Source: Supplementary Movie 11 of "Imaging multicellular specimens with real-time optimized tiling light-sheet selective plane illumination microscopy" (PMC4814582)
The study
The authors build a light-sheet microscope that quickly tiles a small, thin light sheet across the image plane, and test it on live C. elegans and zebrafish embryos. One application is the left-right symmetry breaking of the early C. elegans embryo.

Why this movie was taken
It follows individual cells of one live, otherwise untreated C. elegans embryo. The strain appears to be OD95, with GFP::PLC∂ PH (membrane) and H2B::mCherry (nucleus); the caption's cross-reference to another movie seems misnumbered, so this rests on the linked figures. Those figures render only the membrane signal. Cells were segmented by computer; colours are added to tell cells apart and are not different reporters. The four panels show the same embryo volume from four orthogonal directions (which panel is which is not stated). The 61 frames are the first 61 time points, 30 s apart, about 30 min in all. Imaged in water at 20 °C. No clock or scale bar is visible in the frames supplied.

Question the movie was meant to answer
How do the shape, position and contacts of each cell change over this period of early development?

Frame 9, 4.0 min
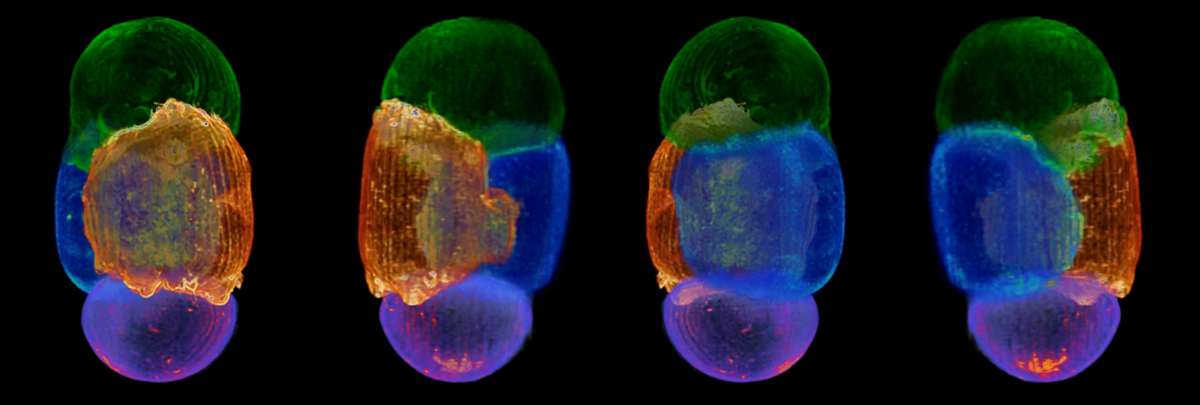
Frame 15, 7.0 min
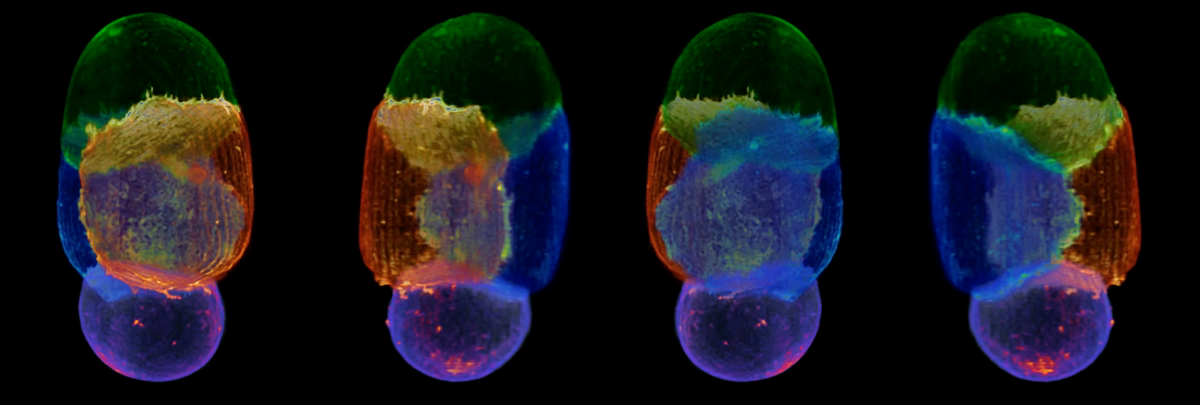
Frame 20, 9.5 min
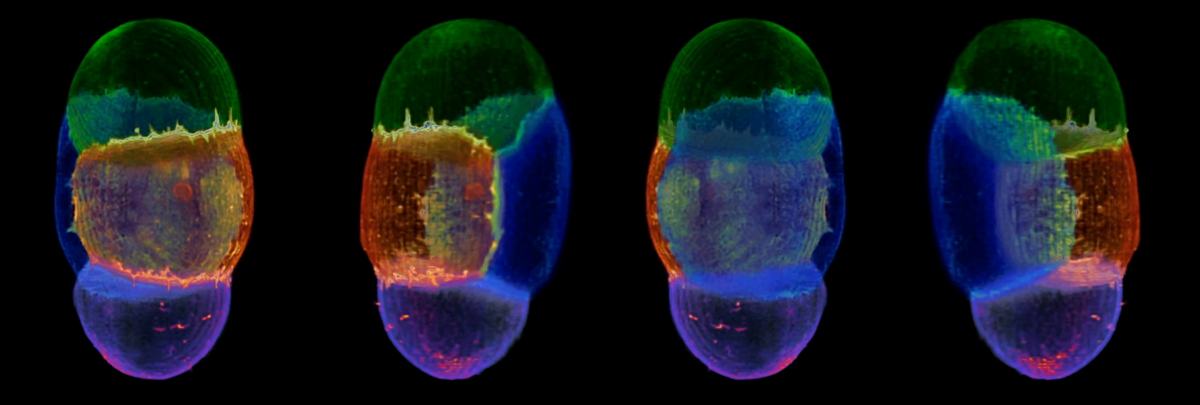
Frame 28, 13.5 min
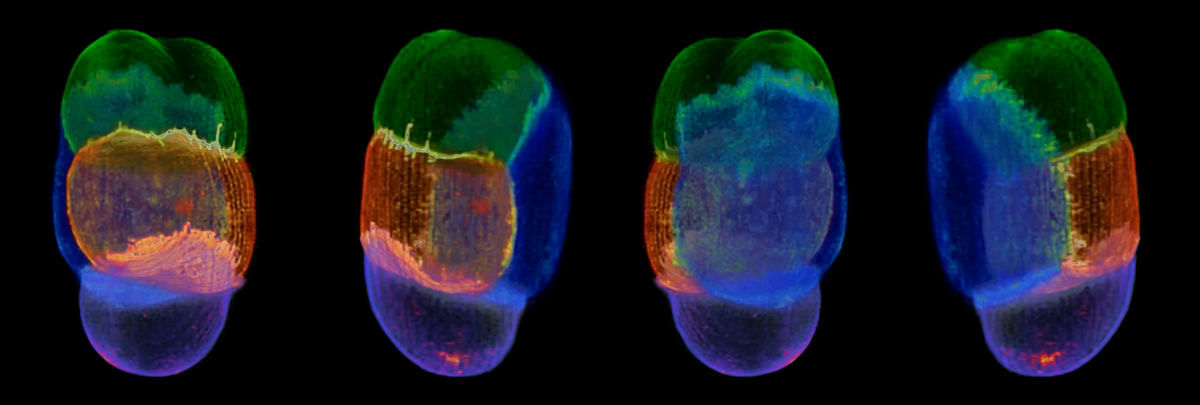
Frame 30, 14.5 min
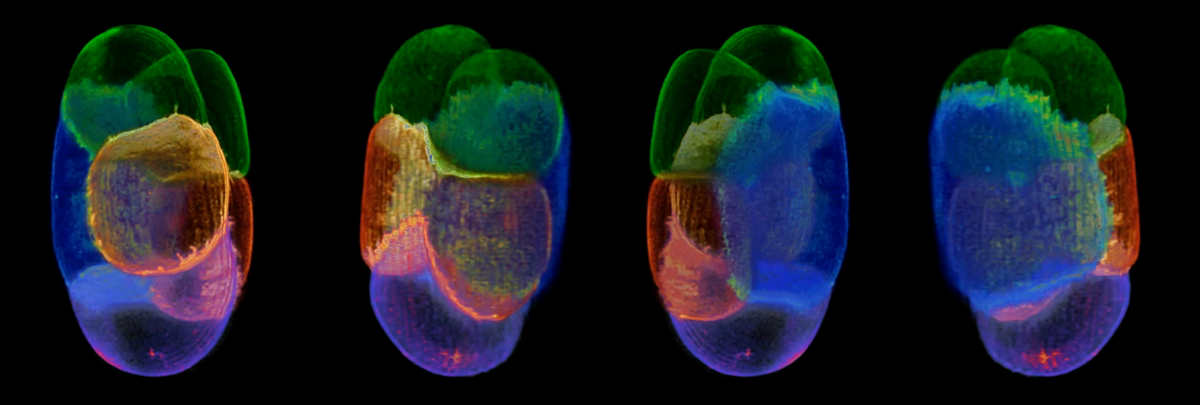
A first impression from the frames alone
The toothed side of the AB/P-lineage margin appears to flip after AB mitotic entry, in two successive cycles. Seen: at 4.0–9.5 min the ABp margin has scallops and spikes pointing posteriorly onto P2. By 11.0–13.5 min the outer edge is smooth, and the teeth sit on the opposite edge of a widening contact band, pointing anteriorly onto ABp. One cycle later the ABpl margin repeats this: teeth point posteriorly onto P2/C at 18.0–24.5 min and anteriorly from about 25.5 to 28.0 min. By the earlier notes, AB chromosomes began condensing at about 7.5–8.0 and 23 min, so each flip follows by roughly 2–3 min. Inference: the AB cell laps over its neighbour while soft, then the interphase neighbour spreads over it once it stiffens, so the cell cycle would decide which cell invades at a shared border. The earlier notes treated the teeth as present or absent, not as changing direction.

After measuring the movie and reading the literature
Cell overlap reverses as worm cells enter mitosis
In one early worm embryo, the ragged edge of a front (AB) cell first lies over its rear neighbour, and about two minutes before the front cell reaches metaphase the overlap reverses; this was seen at one border in each of two successive cell cycles (2 of 2), with the cause untested.

Cells of the early C. elegans embryo do not meet at clean walls. Where an AB cell meets its posterior neighbour, the surface edge is ragged, with scallops and spikes. The first reader saw the teeth change sides twice. They do, in 2 of 2 borders scored, in one embryo. What is missing comes first: no second labelled embryo, no two-colour membranes, no early raw slices, no perturbation. Cause and tooth ownership are untested.

In the four-cell embryo, from 4 to 9 min, a scalloped skirt of ABp lies over P2 with teeth pointing backwards. At 9.5 min the band of double membrane is narrow and teeth point both ways. From 10 min they point forwards over ABp and the band widens. The intensity step at the band's two edges swaps, from 12 anterior / 39 posterior at 9.0 min to 33 / 14 at 10.5 min. One cycle later ABpl-C does the same, more weakly: 27 / 37 at 24.5 min, 33 / 27 at 25.0 min. A fixed window that clipped this margin did not show the swap, and tooth counts were too noisy to use. The first flip is also visible without segmentation, and raw TP25 projections show the late teeth.

There are not two toothed edges. The toothed edge is the surface rim of one curved contact and the smooth edge is its deep crest. Slices at TP25 show the contact bulging into P2 with its rim turned forwards. The rim has crossed the crest, so the overlap has reversed.

The chromosomes time it: both flips come about 2 min before AB metaphase. The sister border ABa-ABp, both cells in the same phase, did not reverse. EMS-P2 was uninformative.

Mitotic rounding of AB is the simplest cause. AB surface tension is reported to rise towards nuclear envelope breakdown while P2 packs in. One result counts against rounding alone: ABp is reported to reach its round plateau about 4.5 min before the end of metaphase, about 8 min here, yet the rim advances until about 12 min. The neighbour may therefore spread actively, perhaps with the formin-tipped fingers known at four-cell contacts.

The paper pictures the late state in Figure 3 and Supplementary Figure 17 without comment and discusses EMS retreat instead. I found no report of the reversal. It is a real event, seen twice in one embryo and probably a new case of known mitotic mechanics. The public images of 52 embryos in PMC10070942 are a good next place to look.

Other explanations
1. Active spreading by the interphase neighbour (the reader's version). Seen: rim advances about 7-8 um and carries finger-like teeth; it keeps advancing after the published rounding plateau. Known: formin-tipped fingers interlock at 4-cell contacts. Against: passive withdrawal of AB gives the same geometry; tooth owner unknown. About 0.28.
2. The neighbour's own cycle, e.g. newborn C respreading. For: C is born at about 22.5 min, about 2-2.5 min before flip 2. Against: P2's nucleus had re-formed by about 4.5 min, some 5 min before flip 1. About 0.1.
3. Shallow and deep rims of a tilting contact. True as geometry, and it removes the idea of two toothed edges; the tilt is nevertheless a real reversal of which cell is outermost.
4. Segmentation, colour or rendering artefact. Opposed by checks for cycle 1. For cycle 2 the flip itself was not checked in an unsegmented rendering at high zoom. About 0.03.
5. Retraction fibres. Possible for the brief two-way teeth at 9.0-10.0 and 24.5-25.0 min; about 0.04 as a full account.

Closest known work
PMC12236823 (opened by keyword), nearest: tension map of early embryos. Same: AB and EMS tension rises to NEBD; P2 bulges early and packs tightly late. Differs: whole-cell tensions; no toothed rim or reversal in the passages read.
PMC10070942 (opened by keyword): shape in 52 embryos; mitotic rounding timed for ABa and ABp; contact areas measured. Differs: no rim direction or overlap reversal in the passages read. Its public images could test this.
PMC6679585 (opened by keyword): formin-tipped fingers interdigitate at 2- and 4-cell contacts. Differs: no direction or flip.
PMC8484649 (opened by keyword): ABpl sends a lamellipodium into the groove of dividing EMS. Same: extension over a dividing neighbour. Differs: another border, no reversal.
PMC3254656 (opened by keyword, a check, with a methods passage only; the result is from its abstract): contact bulges from higher-tension AB into P1 at the two-cell stage.
Left as new: the timed reversal of overlap at one border, repeated one cycle later.

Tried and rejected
Tooth area and edge roughness: noisy, did not show the flip cleanly. Fixed window in cycle 2: no clean crossover, margin clipped; replaced by a moving window, usable to 26.0 min. EMS-P2 as a control: edge steps too weak. Other eight-cell borders were looked at but not scored. Single segmented cells in Figure 3 g, h cannot show tooth ownership, since both are drawn with the same shared bright membrane. Myosin movies do not resolve teeth. Searches found no report of the flip; they cover titles and abstracts of openly licensed papers only.

